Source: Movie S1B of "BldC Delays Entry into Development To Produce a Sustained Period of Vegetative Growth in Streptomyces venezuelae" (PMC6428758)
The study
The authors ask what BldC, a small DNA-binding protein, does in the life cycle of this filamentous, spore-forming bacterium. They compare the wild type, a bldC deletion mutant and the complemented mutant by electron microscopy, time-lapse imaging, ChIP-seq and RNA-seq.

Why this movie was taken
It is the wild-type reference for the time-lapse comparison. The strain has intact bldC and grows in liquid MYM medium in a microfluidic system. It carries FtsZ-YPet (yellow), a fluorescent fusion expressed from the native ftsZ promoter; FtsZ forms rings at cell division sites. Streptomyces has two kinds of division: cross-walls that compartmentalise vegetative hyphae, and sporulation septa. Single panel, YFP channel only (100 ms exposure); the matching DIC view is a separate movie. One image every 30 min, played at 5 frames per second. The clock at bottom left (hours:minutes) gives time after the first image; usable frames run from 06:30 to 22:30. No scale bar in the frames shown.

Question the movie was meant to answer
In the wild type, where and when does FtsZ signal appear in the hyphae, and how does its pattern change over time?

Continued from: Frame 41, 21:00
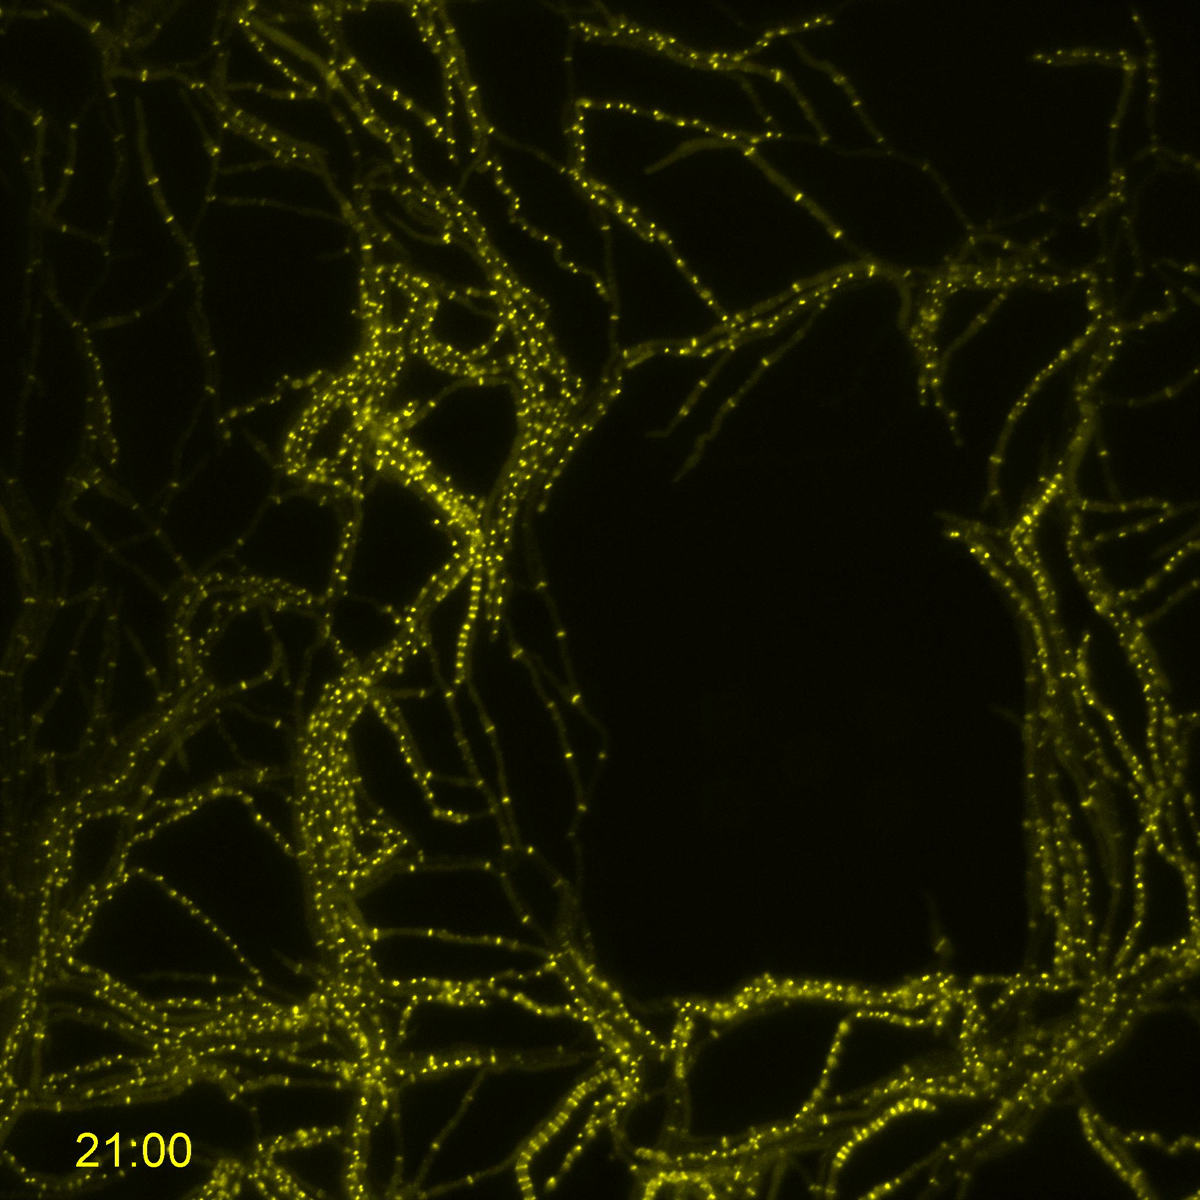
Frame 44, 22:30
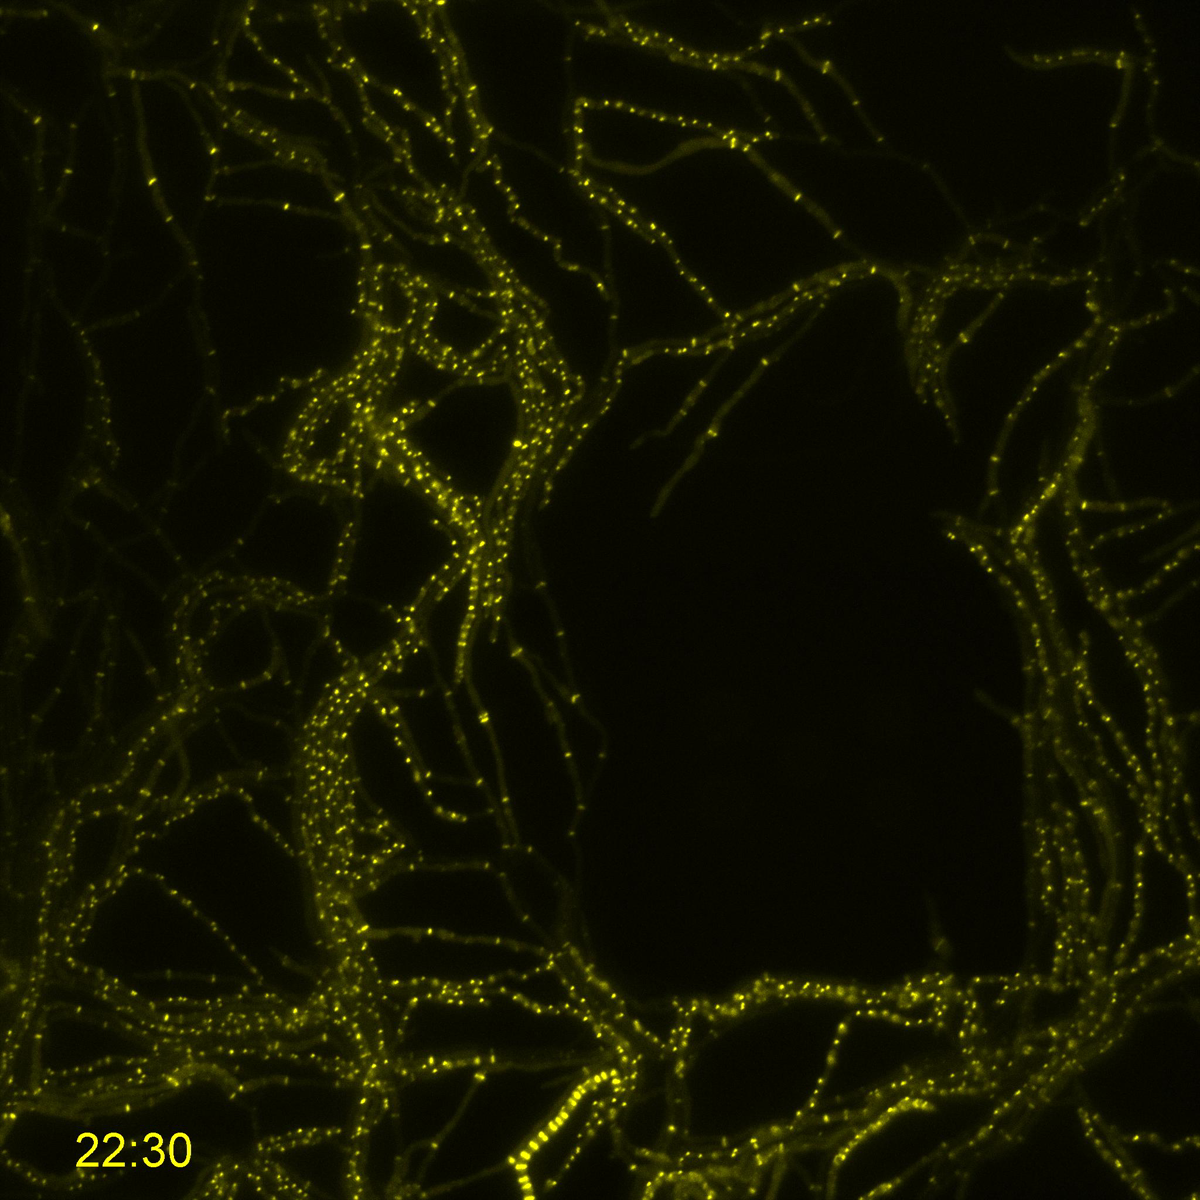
Most of the mycelium is losing its last division-associated FtsZ, while one late compartment reaches its ladder peak and a minority still grow. In the central bundle and lower-edge filaments, FtsZ-YPet points dim further but hold their rows, so the final loss takes hours. This fits remnants at nearly closed septa, though closure remains unseen in this channel.

The late ladder below and to the right of the central bundle brightened by 21:30 and now has strong, regular rings with darker gaps, as expected when FtsZ gathers into rings. The ladder farther along held until about 22:00, then broke into weaker spots, so even late compartments are out of step.

The slender branches under the upper hyphae advanced again, the longer one at an undiminished or slightly faster pace and about twice as far as its partner. They formed no ladder, and a band in the longer branch gave way to a stronger one nearer the tip, the same turnover seen in young vegetative hyphae. Above them, a mostly diffuse branch also lengthened markedly. Wild-type sporulation is therefore widespread but still not universal, with growth persisting in compartments that lack ladders.

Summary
Wild-type *S. venezuelae* uses FtsZ first for sparse cross-walls in growing hyphae, then for mass division into prospective spores. From 06:30 to 08:30 hyphae extended and branched, with diffuse FtsZ-YPet and isolated bands behind the tips. From about 09:00 one filament, then another, brightened and filled with foci that became regular ladders by 10:30. Ladders then spread unevenly to side branches and bundles, and were most widespread around 15:00–17:30, with total signal highest at 16:30. Each took about 60–90 minutes to form. Tips stopped as ladders formed or matured, but one branch kept advancing for about an hour while its rings assembled, so FtsZ accumulation can begin before polar growth ends. FtsZ probably accumulated and then gathered into stable sites. The first ladder began to dim by 12:30, others followed, and by 19:30–22:30 many were rows of small points. Septum closure isn't visible in this channel, but the matching DIC movie shows the earliest ladder's filament becoming a zigzag chain of short segments by 15:00 and many bundles beaded later. That supports ring constriction followed by FtsZ loss. At 22:30 one late ladder was still bright, and some branches were still growing.

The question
FtsZ-YPet appears in two patterns. Vegetative hyphae carry diffuse protein and irregular single bands behind tips and near some branch points (06:30–10:30). Sporulating filaments form long, regular ladders, first at about 09:00–10:30 and in most areas by 15:00–17:30. The ladders shrink to points and fade by 22:30, out of step between filaments. The movie answers where and when clearly for this field; 10:30 shows both patterns side by side. What the signal achieves needs the DIC partner, which shows chains forming where ladders had been. Alone, it can't show what BldC does. In the study's mutant movie, short hyphae already carry crowded bands by 04:30–06:30, whereas the complemented strain still has long hyphae with isolated bands at 06:30 and ladders by 08:30. That comparison, one field each, suggests BldC delays the crowded pattern.

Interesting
1. Some ladders stop abruptly along a filament while its continuation keeps sparse bands or grows. At one such boundary, DIC shows an uninterrupted filament, and the contrast held for hours. Cross-walls may isolate compartments that commit separately; in other wild-type *S. venezuelae* movies ladders form in the tip compartment, and without cross-walls they spread through the mycelium [PMC8748795]. I am fairly confident, though no cross-wall is seen. Test with a membrane stain, a sporulation-promoter reporter and photobleaching across the boundary.

2. FtsZ points keep their ladder rows for hours after the bars shrink, even in filaments that DIC shows as beaded chains. Other work reports rings lasting about 1.5–2 hours [PMC4852455; PMC8748795]. A remnant may stay at closed or nearly closed septa. The persistence is clear, the cause uncertain. Test with a septal-wall label, super-resolution imaging and FtsZ photobleaching recovery.

3. Two curved, unladdered branches at the upper edge of the open area carried diffuse FtsZ at 10:30, but were barely visible ghosts at 15:00, while neighbours brightened. The longer one lost about half its signal by 12:30 and four-fifths by 15:00. DIC rules out leaving focus: it stays sharp and in place, stops growing, and later loses about half its contrast. It may have shut down and slowly emptied or lysed; bleaching without new synthesis could explain the early loss. I am confident of the signal loss, not of death. Test with a constitutive cytoplasmic reporter and propidium iodide.

